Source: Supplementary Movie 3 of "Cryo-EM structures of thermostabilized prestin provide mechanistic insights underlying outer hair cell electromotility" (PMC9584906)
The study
The authors study prestin, the voltage-driven motor protein in the lateral membrane of cochlear outer hair cells (OHCs). They combine cryo-EM structures of a stabilised prestin with different bound anions, electrical recordings of prestin mutants in cultured cells, and simulations. Salicylate is a known inhibitor of prestin's motor activity.

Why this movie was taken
It is the washout counterpart of a movie in which salicylate was added to OHCs. OHCs were isolated from wild-type FVB/NJ mice. Here the cells begin in bath solution with 1.5 mM salicylate, which is perfused away starting at time zero. The images are greyscale, apparently transmitted light, and no fluorescent marker is mentioned. Four narrow image strips sit side by side, each showing one upright elongated cell; they appear to be separate cells, though the legend does not say so. The clock at the top runs from 0 to about 200 s (3 min 20 s) over 61 frames, so about 3.3 s per frame if evenly spaced. Scale bar 20 µm.

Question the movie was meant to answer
Does the shape or size of isolated OHCs change when salicylate is removed, and if so, how and when?

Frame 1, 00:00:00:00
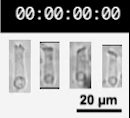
These are isolated outer hair cells, the cochlear cells that amplify sound by changing length. Each has an apical cuticular plate bearing stereocilia, visible here as a dark, often tilted cap or a ragged tip, then a cylindrical shaft, and a round nucleus toward the basal, synaptic end. From other work, the lateral membrane along the shaft is densely packed with prestin, backed by a spectrin-actin cortex and held taut by turgor. Depolarisation moves prestin toward a compact state and the cell shortens; hyperpolarisation expands it and the cell lengthens. Anions, normally chloride, set how prestin responds to voltage, although a mutant with a fixed charge at the site still works while ignoring salicylate (PMC8755724). Salicylate competes for that site and blocks the voltage-driven motion.

At time zero the bath still contains 1.5 mM salicylate, close to the 1.6 mM reported for half-block (PMC7148382), so prestin is probably partly, not fully, inhibited. In the companion movie, adding the same dose lengthens outer hair cells by about 3%, so these four probably start slightly elongated. They look intact, about 15 to 20 µm long and 5 µm wide. The first cell's shaft is narrower than its nuclear end, but its own drug-free shape is not shown, so I cannot attribute that to salicylate. Washout now asks whether freeing the anion site reverses the elongation. Slow shape change could also come from turgor or resting potential, so length and width must be followed together.

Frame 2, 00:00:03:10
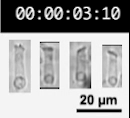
The four outer hair cells hold their shape over the first 3.3 s of washout. In each, the distance from cuticular plate to basal nucleus and the width of the shaft are unchanged within what these small images resolve, so a length change of a percent or two could be missed.

This does not show that prestin is indifferent to losing salicylate, because the drug has probably not left it yet. The bath must first exchange around the cells. Other work also indicates that salicylate acts from the cytoplasmic side, crossing the membrane largely as the uncharged acid, so the internal pool must drain before chloride can retake the anion site. Prestin itself switches in well under a millisecond, so any later shape change over seconds would more likely be paced by drug clearance, or by slower turgor and cortical adjustment, than by the motor. The steady outlines also argue against an abrupt osmotic or mechanical jolt from starting perfusion.

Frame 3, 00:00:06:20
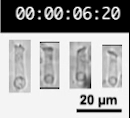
The four outer hair cells still hold their resting length and girth about 6.7 s into washout. In each, the cuticular plate keeps its position and tilt, the basal nucleus stays put, and the shaft walls keep their spacing. Slight differences in grain within the cytoplasm below the plate are no larger than frame-to-frame flicker, so I do not read them as organelle movement.

The balance between turgor and the cortex-backed lateral membrane has therefore not shifted detectably. Either salicylate still occupies most of the prestin, probably because bath exchange and efflux from the cytoplasm are incomplete, or some prestin has already been freed but its change in membrane area is too small to see here. The frames cannot separate these. They do make an immediate, large shape change at the start of perfusion unlikely, leaving a slower response as the possibility to follow.

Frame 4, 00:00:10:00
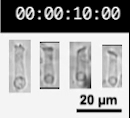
The four outer hair cells remain at their resting shape 10 s into washout: the cuticular plates keep their tilt, the nuclei stay at the basal end, and neither shaft length nor shaft width changes detectably. The grain beneath the plate looks slightly softer in the fourth cell, but this is no more than flicker and shows no rearrangement of the cytoplasm.

With three intervals now steady, any drift in length has probably been slower than a few hundredths of a micrometre per second, since a faster one would have added up to a visible shift. The lateral membrane area and the turgor stretching it therefore still appear balanced. Drug still held in the cytoplasm remains a plausible reason, but the bath concentration is not measured here, so steady shape cannot tell us how much prestin is still inhibited.

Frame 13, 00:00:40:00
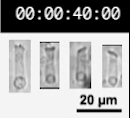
The outer hair cells keep their resting length 40 s into washout, so any prestin freed so far has not visibly changed the area of the lateral membrane. In all four, the distance from cuticular plate to basal nucleus is steady to about 0.05 µm, and the first, third and fourth cells also keep their shaft width.

The second cell begins moving sideways after about 15 s, has covered most of the distance by 30 s, and lies about 0.7 to 0.8 µm from its starting place at 40 s. Material beside it moved the same way, so perfusion flow or field drift probably carried it. During this move its upper shaft becomes waisted, narrowing by about 0.4 to 0.5 µm just below the plate, while the plate looks more sharply bounded and slightly upturned. A roll around the long axis would explain plate and shaft changing together. True narrowing at constant volume should lengthen the cell, and its length is unchanged.

Any length drift is now probably below about 0.002 µm per second. Incomplete drug clearance is still possible, but so is freed prestin having little effect on resting shape.

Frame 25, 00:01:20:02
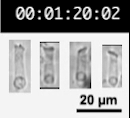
The third outer hair cell has probably begun to shorten by 80 s, while the other three still hold their resting length. From about 50 to 55 s its cuticular plate has crept toward a nearly stationary nucleus, and the spacing is now about 0.16 µm, or 1.4%, smaller. The change builds steadily, so it is not flicker, but it is too small to show a matching widening of the shaft. In the first, second and fourth cells the spacing stays within about 0.07 µm of its starting value.

The second cell drifts back toward its starting place, the nucleus by about 0.6 µm and the plate by 0.4 µm, with neighbouring material returning too, so this is displacement with a slight lean and not motor activity. The waist that appeared with the first displacement persists through most of the interval and starts to fill as the cell returns. Its tie to that movement, at constant length, favours roll over constriction.

If the third cell's shortening is real, salicylate has probably begun to leave its prestin, and the lateral membrane is settling toward a smaller area. In the other cells clearance may simply be slower, but these frames cannot show how much prestin is free.

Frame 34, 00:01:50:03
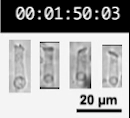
Shortening is now under way in three of the four outer hair cells, so the balance between lateral membrane area and turgor is shifting. Between 80 and 110 s the spacing from cuticular plate to nuclear centre falls by about 0.25 µm in the second cell, 0.17 µm in the third and 0.13 µm in the fourth. The first cell changes by about 0.06 µm, too little to count yet.

The moving parts differ. In the third and fourth cells the plate lowers toward a nearly still nucleus. In the second the plate holds, and mainly the basal rim of the nucleus rises, so nuclear rounding, rotation or focus may supply part of its change. The fourth cell also shifts sideways slightly, plate and nucleus together, which is displacement.

The second cell's waist has filled, leaving an even shaft as the cell returns to its place, which fits a roll better than constriction. The third cell's shaft has also widened slightly, by just over 0.1 µm; a shortening cell of constant volume should widen, and simple tilting would not widen it.

A similar slow change in separate cells favours a common cause. Salicylate leaving prestin would fit, with drug clearance setting the pace, though voltage and turgor are unmeasured.

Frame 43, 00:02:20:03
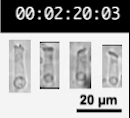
The outer hair cells continue to shorten between 110 and 140 s, with the second, third and fourth responding at similar rates. Plate-to-nucleus spacing falls by a further 0.2 µm or so in each, about 0.006 to 0.007 µm per second, bringing the total since time zero to about 0.4 µm in the second and fourth cells and 0.5 µm in the third. The first cell now joins weakly, its ragged apex lowering so that the total reaches about 0.14 µm, or 1%.

The third and fourth cells shorten mainly by the cuticular plate descending, with no change in tilt large enough to account for it. In the second the nucleus still does most of the moving, although its apical rim is now starting to rise too, so the shaft itself is beginning to shorten. The third cell's shaft widens a little further, and the second cell's upper shaft now slightly exceeds its starting width.

Steady change over tens of seconds is far slower than prestin's own switching, so something upstream probably sets the pace: salicylate leaving the cytoplasm, or the cortex and turgor settling. The widening makes a tilting cell a poor explanation, but it does not separate a smaller prestin area from slow swelling, which would also shorten and widen the shaft.

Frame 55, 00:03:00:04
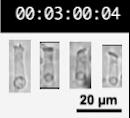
The outer hair cells are still shortening between 140 and 180 s, and the wider shafts now show that this is a change of cell shape. Spacing falls by another 0.3 µm or so in the second and third cells, 0.15 µm in the fourth and 0.07 µm in the first. In the third cell the basal pole also rises by about 0.3 µm as the plate descends, so the whole cell is shorter. In the second the plate barely moves and the nucleus rises toward it; its basal pole cannot be traced, so its total length is less certain.

The third cell's shaft widens by about 0.2 µm over this interval and the second cell's by about 0.1 µm. Shortening by 2% at constant volume needs only about 0.05 µm, so some swelling, flattening or focus change probably adds to it, most of all in the third cell.

As salicylate leaves and chloride regains the anion site, prestin probably settles at a smaller average membrane area. Other structures fit that direction, since the chloride-bound form is more compact than a form with an inhibitory anion, sulfate (PMC10628124). Rising turgor remains a real alternative. Relief of salicylate's block of KCNQ4 potassium current (PMC4387930) would tend to hyperpolarise and lengthen the cells, so that route does not predict shortening.

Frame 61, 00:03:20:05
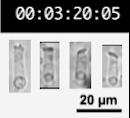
The outer hair cells go on shortening through the last 20 s, with no clear plateau and no rebound. Plate-to-nucleus spacing falls by a further 0.1 µm or so in the second, third and fourth cells, about 0.004 to 0.007 µm per second, close to the earlier pace. The first cell changes by about 0.04 µm. The second cell's nucleus continues toward its plate, and the third cell's basal pole rises a little more as its shaft widens.

The totals since washout began are about 0.9 µm in the third cell, 0.8 µm in the second, 0.6 µm in the fourth and 0.25 µm in the first. The shortening is therefore small and slow, shared by the cells but unequal. The third cell's shaft is about 0.6 µm wider than at the start and the second's about 0.3 µm, so shortening is coupled to widening, with no collapse.

Continued movement suggests a new balance between lateral membrane area and turgor has not been reached. This fits prestin probably settling at a smaller average area as chloride replaces salicylate, paced by drug clearance. With neither voltage nor turgor measured, and more widening in the third cell than constant volume requires, the movie supports that mechanism without proving it.

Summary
Outer hair cells balance turgor against a lateral membrane packed with prestin and backed by a spectrin-actin cortex, so a change in prestin's average area should alter cell length. Salicylate competes for prestin's anion site from the cytoplasmic side (PMC5395958), and washout should let chloride return. For about the first 50 s all four cells kept their cuticular-plate-to-nucleus distance. The third cell then began to shorten at about 50 to 55 s, the second and fourth between about 80 and 95 s, and the first, weakly, at around 110 s. Shortening then ran at a few thousandths of a micrometre per second to the end, without a clear plateau.

By 200 s the spacing from plate to nuclear centre had fallen by about 0.9 µm (8%) in the third cell, 0.8 µm (6%) in the second, 0.6 µm (5%) in the fourth and 0.25 µm (1.6%) in the first. As a share of whole-cell length these are smaller, roughly 1 to 6%. The shafts widened too, by about 0.6 µm in the third cell, 0.3 µm in the second and 0.1 to 0.2 µm in the fourth. The delay and slowness probably reflect drug clearance or turgor adjustment, because prestin itself switches in under a millisecond.

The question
The movie answers it: removing salicylate is followed by a slow shortening, clear in three cells and slight in the first, with widening in the cells that shorten most. The 0, 80, 140 and 200 s frames show it best. The direction is opposite to the companion movie, where adding 1.5 mM salicylate lengthens the cells, and the authors report a mean shortening of 2.9±1.5% in 12 cells. Both fit prestin settling at a smaller average area once salicylate leaves. Salicylate's effect need not copy prestin's normal voltage-driven expansion, though, since it raises linear capacitance about twice as much as voltage does (PMC8755724). Drug level, voltage and turgor were not measured and no drug-free perfusion control is shown. Shortening had probably not finished.

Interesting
The third cell widened by about 11%, more than the 3% or so that its shortening needs at constant volume. Slow swelling could therefore contribute, and swelling alone can shorten an outer hair cell; roll or focus could also exaggerate the width. Confidence is moderate. Volume imaging with prestin-null cells and an osmotic control would separate these.

The nucleus does not behave alike in every cell. In the third, the basal pole rises with the nucleus, so the whole cell shortens. In the second, the plate hardly moves, the nucleus becomes smaller in outline, and cytoplasm appears below it, so part of its shortening may be nuclear displacement or rotation. Measured only to the nucleus's apical edge, its spacing still falls by about 0.5 µm. Membrane and nuclear dyes with confocal stacks would test this.

The cells respond at different times and by different amounts. The first cell, with its ragged apex, lags most, which could reflect slower drug clearance, damage, or different turgor or resting voltage. I am fairly sure of the difference but not the cause. Nonlinear capacitance recorded during washout would show whether its prestin recovered.

The second cell's waist, from about 20 to 90 s, came and went with a sideways displacement, before it shortened. Roll is the likeliest cause, so it should not be read as a prestin response.

